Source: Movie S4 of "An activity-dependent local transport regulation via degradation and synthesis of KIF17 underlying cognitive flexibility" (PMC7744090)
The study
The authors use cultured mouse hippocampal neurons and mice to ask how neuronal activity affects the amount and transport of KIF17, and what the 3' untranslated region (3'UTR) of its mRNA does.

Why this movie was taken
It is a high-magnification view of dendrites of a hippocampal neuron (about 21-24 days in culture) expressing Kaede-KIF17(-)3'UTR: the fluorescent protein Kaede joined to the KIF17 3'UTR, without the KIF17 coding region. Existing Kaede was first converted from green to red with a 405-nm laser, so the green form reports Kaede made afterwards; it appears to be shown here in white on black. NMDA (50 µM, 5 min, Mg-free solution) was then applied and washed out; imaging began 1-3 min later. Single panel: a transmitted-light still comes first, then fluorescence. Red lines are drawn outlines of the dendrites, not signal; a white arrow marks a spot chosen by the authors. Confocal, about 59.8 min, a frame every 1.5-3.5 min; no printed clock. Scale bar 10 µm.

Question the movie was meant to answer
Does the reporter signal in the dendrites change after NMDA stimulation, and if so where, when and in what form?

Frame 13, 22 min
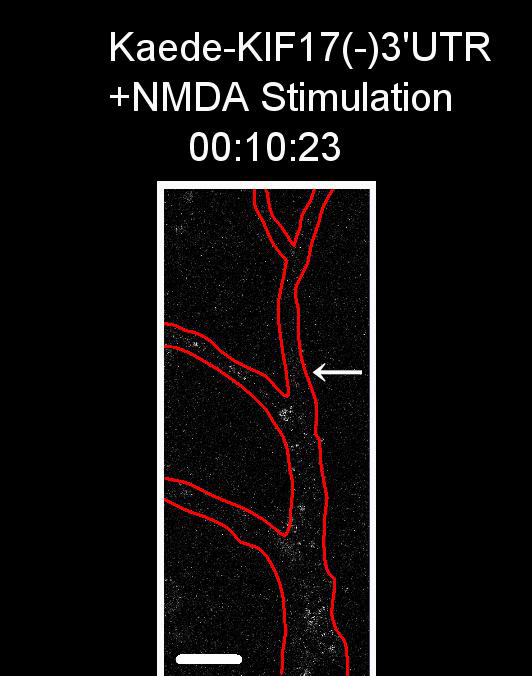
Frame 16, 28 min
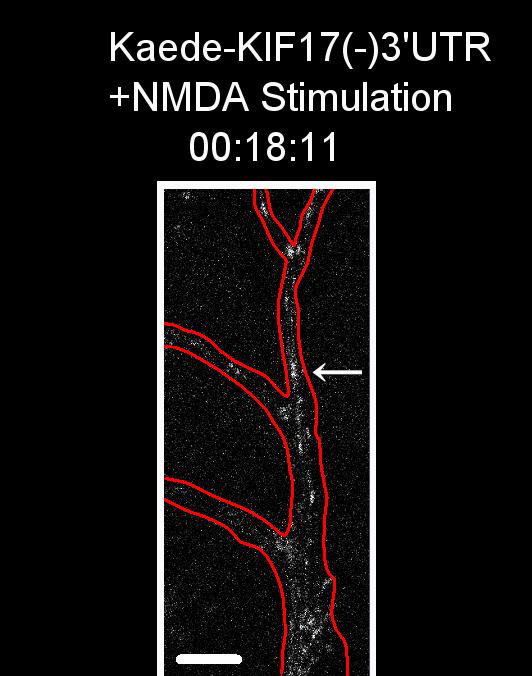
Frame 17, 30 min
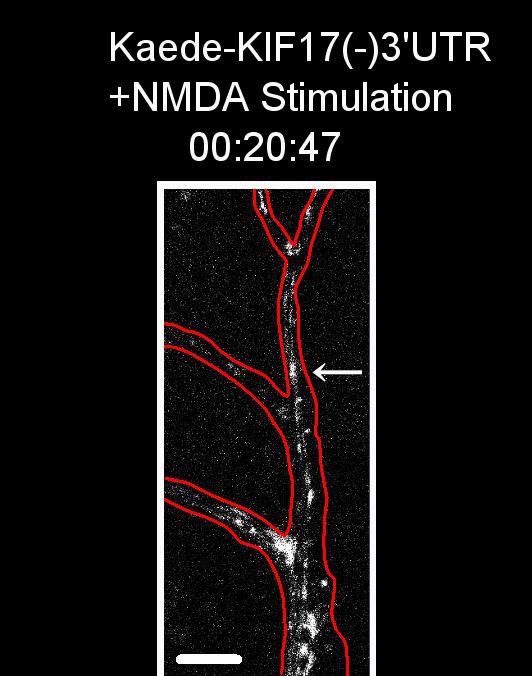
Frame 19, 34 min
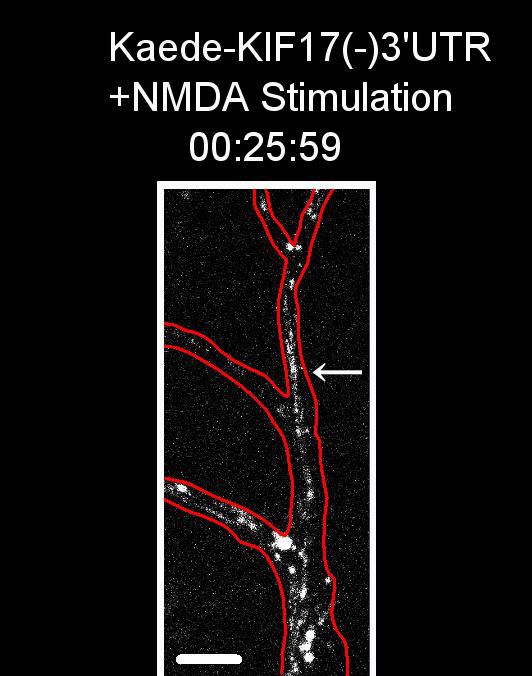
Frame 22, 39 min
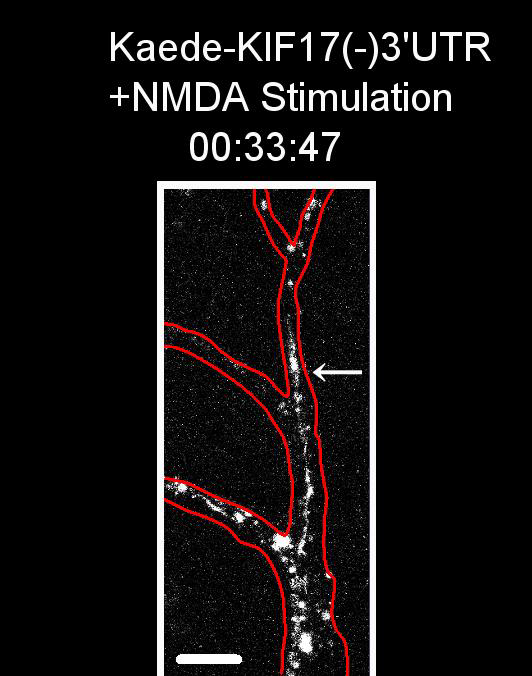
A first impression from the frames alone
Distal dendrite acquires discrete reporter before the main proximal surge. Seen: at 18:11 the narrow distal trunk, the fork and the arrowed stretch already carry a line of foci, while the lower branch junction and its side branch hold only haze. The large proximal surge appears at 20:47. Established: free Kaede supplied by the soma should be at least as abundant proximally as distally. Inference: a distal lead would favour synthesis in, or release from, distal sites. A tilted or shifted focal plane could produce the same order, and 15:35 already shows some proximal gain, so the lead is suggestive only.

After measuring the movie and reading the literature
Outer dendrite looks earlier, but base starts too
In one dendrite a glowing reporter of new protein forms dots along the thin outer part about one frame before the thick base and a lower side branch brighten fully, but the base starts to brighten just as early, and none of five stimulated panels from other movies shows a clear outer-first lead.

The deciding tests are missing: no z-stack, volume marker or red channel accompanies this movie, so focus, thickness and a real delay cannot be separated. Everything below concerns one dendrite.

After NMDA, new green Kaede appears between 15:35 and 20:47. The first reader saw the thin distal trunk, fork and arrowed stretch carry foci at 18:11 while the lower branch point and its side branch looked hazy. That is in the pixels: the fork goes from 0 to 314 bright pixels and the arrowed stretch from 0 to 289, while the lower side branch holds 13 until it jumps to 738 at 20:47. As a share of the early plateau the fork stands at 0.98 and the upper trunk near 0.6, against 0.33 at the base and 0.04 in the side branch.

The inference of a distal lead does not hold up. Onset is at 15:35 in three of nine segments, which are the fork, the lower junction and the base; four follow at 18:11, including the narrow and arrowed trunk, and two at 20:47. Per unit length the base gains more at every step: 259 against 67, then 510 against 268, then 1470 against 372. It also carries 1474 bright pixels at 18:11, so it is not only haze.

Several measurements favour the first reader. Gain per area at 18:11 is higher distally. The fork and narrow trunk precede the base under both normalisations; only the arrowed stretch changes place. Saturation makes the base look more advanced than it is. New signal at the base is already narrow at 18:11 (7 pixels, from 16), so spread-out haze is not the whole explanation.

Focus may contribute but is untested. The field begins to shift at 15:35 and base granules lose their pattern, yet upper-branch granules stay matchable. The side branch rises, dips and then jumps. S6 changes from haze to sharp lines, and S3 jumps 3.6-fold at the soma in one frame.

None of five stimulated panels in four other movies shows a clear distal lead at half-rise: four have the far end 1.9-3.3 minutes later, and S3 has it 0.2 minutes earlier, within a frame. Early hints of the opposite exist in S3 and in the actinomycin panel.

The paper holds stronger tests: time constants of 348 puncta do not depend on distance, dendrite and soma do not differ, and severed dendrites still gain Kaede. Fig. 4H prints this frame at 18'. Local synthesis rests on those experiments, not on this timing. I judge the lead mainly geometry, display and normalisation, probably with focus, at about 60 percent. The late side branch is the one unexplained remainder, seen once.

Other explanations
1. Focus or tilt change over frames 15-17, a possible part of the best explanation (about 45% that it contributes materially; untested). FOR: drift from frame 15; base granules decorrelate; lower side branch rises at 15 (+3.6), falls at 16 (1.8), then jumps to 23.8; S6 turns from wide haze to thin sharp lines (band-pass SD 4.1, 5.2, 7.4; mean 7.9, 9.3, 9.3) and S3 soma signal jumps 3.6-fold in one frame with pattern correlation 0.28, though a gain step could do the latter. AGAINST: upper-branch granules remain matchable at r 0.80.
2. True branch-specific delay of synthesis or puncta formation, lower side branch last by 2-3 min (about 20%). FOR: 0.04 against 0.60 in mid trunk. AGAINST: one branch, one dendrite; its small rise at frame 15.
3. True distal-first synthesis (about 8%). FOR: normalised fractions, per-area gain, weak early hints in S3 and S5 ActD. AGAINST: base onset no later; 0 of 5 panels at half-rise; uniform time constants in Fig. 4I.
4. Soma-supplied Kaede alone (about 5%). AGAINST: the paper's severed dendrites still gain signal. Timing in this movie does not exclude it.
5. NMDA swelling and recovery altering concentration (about 7%): untestable without a filler.

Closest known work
PMC7744090 (source, opened): same movie, distance-independent time constants, synthesis in severed dendrites. Left over: frame-by-frame onset order within this one dendrite, which it does not report in the passages read.
PMC8020670 (opened, passages): 3'UTR reporters of Camk2a, beta-actin and Psd95 recovering after whole-cell bleaching in cultured neurons; same kind of assay, different UTRs and stimuli; no distal-first onset in the passages read.
PMC4556669 (opened, passages): Kaede with beta-actin 3'UTR in zebrafish growth cones compared with axon; same reporter logic, other compartment and organism.
PMC5478209 (opened, no keyword match; only abstract opening seen): glutamate-receptor-triggered somatodendritic tau translation; no timing by distance seen.
What is left as new: at most a late lower side branch, one case.

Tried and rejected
Identical consecutive frames: none in 9-32. Background gain step at 15-17: none. Pixel noise: standard errors 0.2-0.5 grey levels against gains of 10-25. First drift estimate gave spurious 44-52 px values and was contaminated by trunk signal; replaced by bounded granule matching, whose 6 px limit is reached at frames 21-25. Width analysis failed once, redone on straightened profiles. Late-half normalisation keeps fork, narrow trunk and mid trunk ahead of the base but puts the arrowed stretch after it. Focus itself could not be tested. S1 and S7 not opened (other constructs, seconds scale).

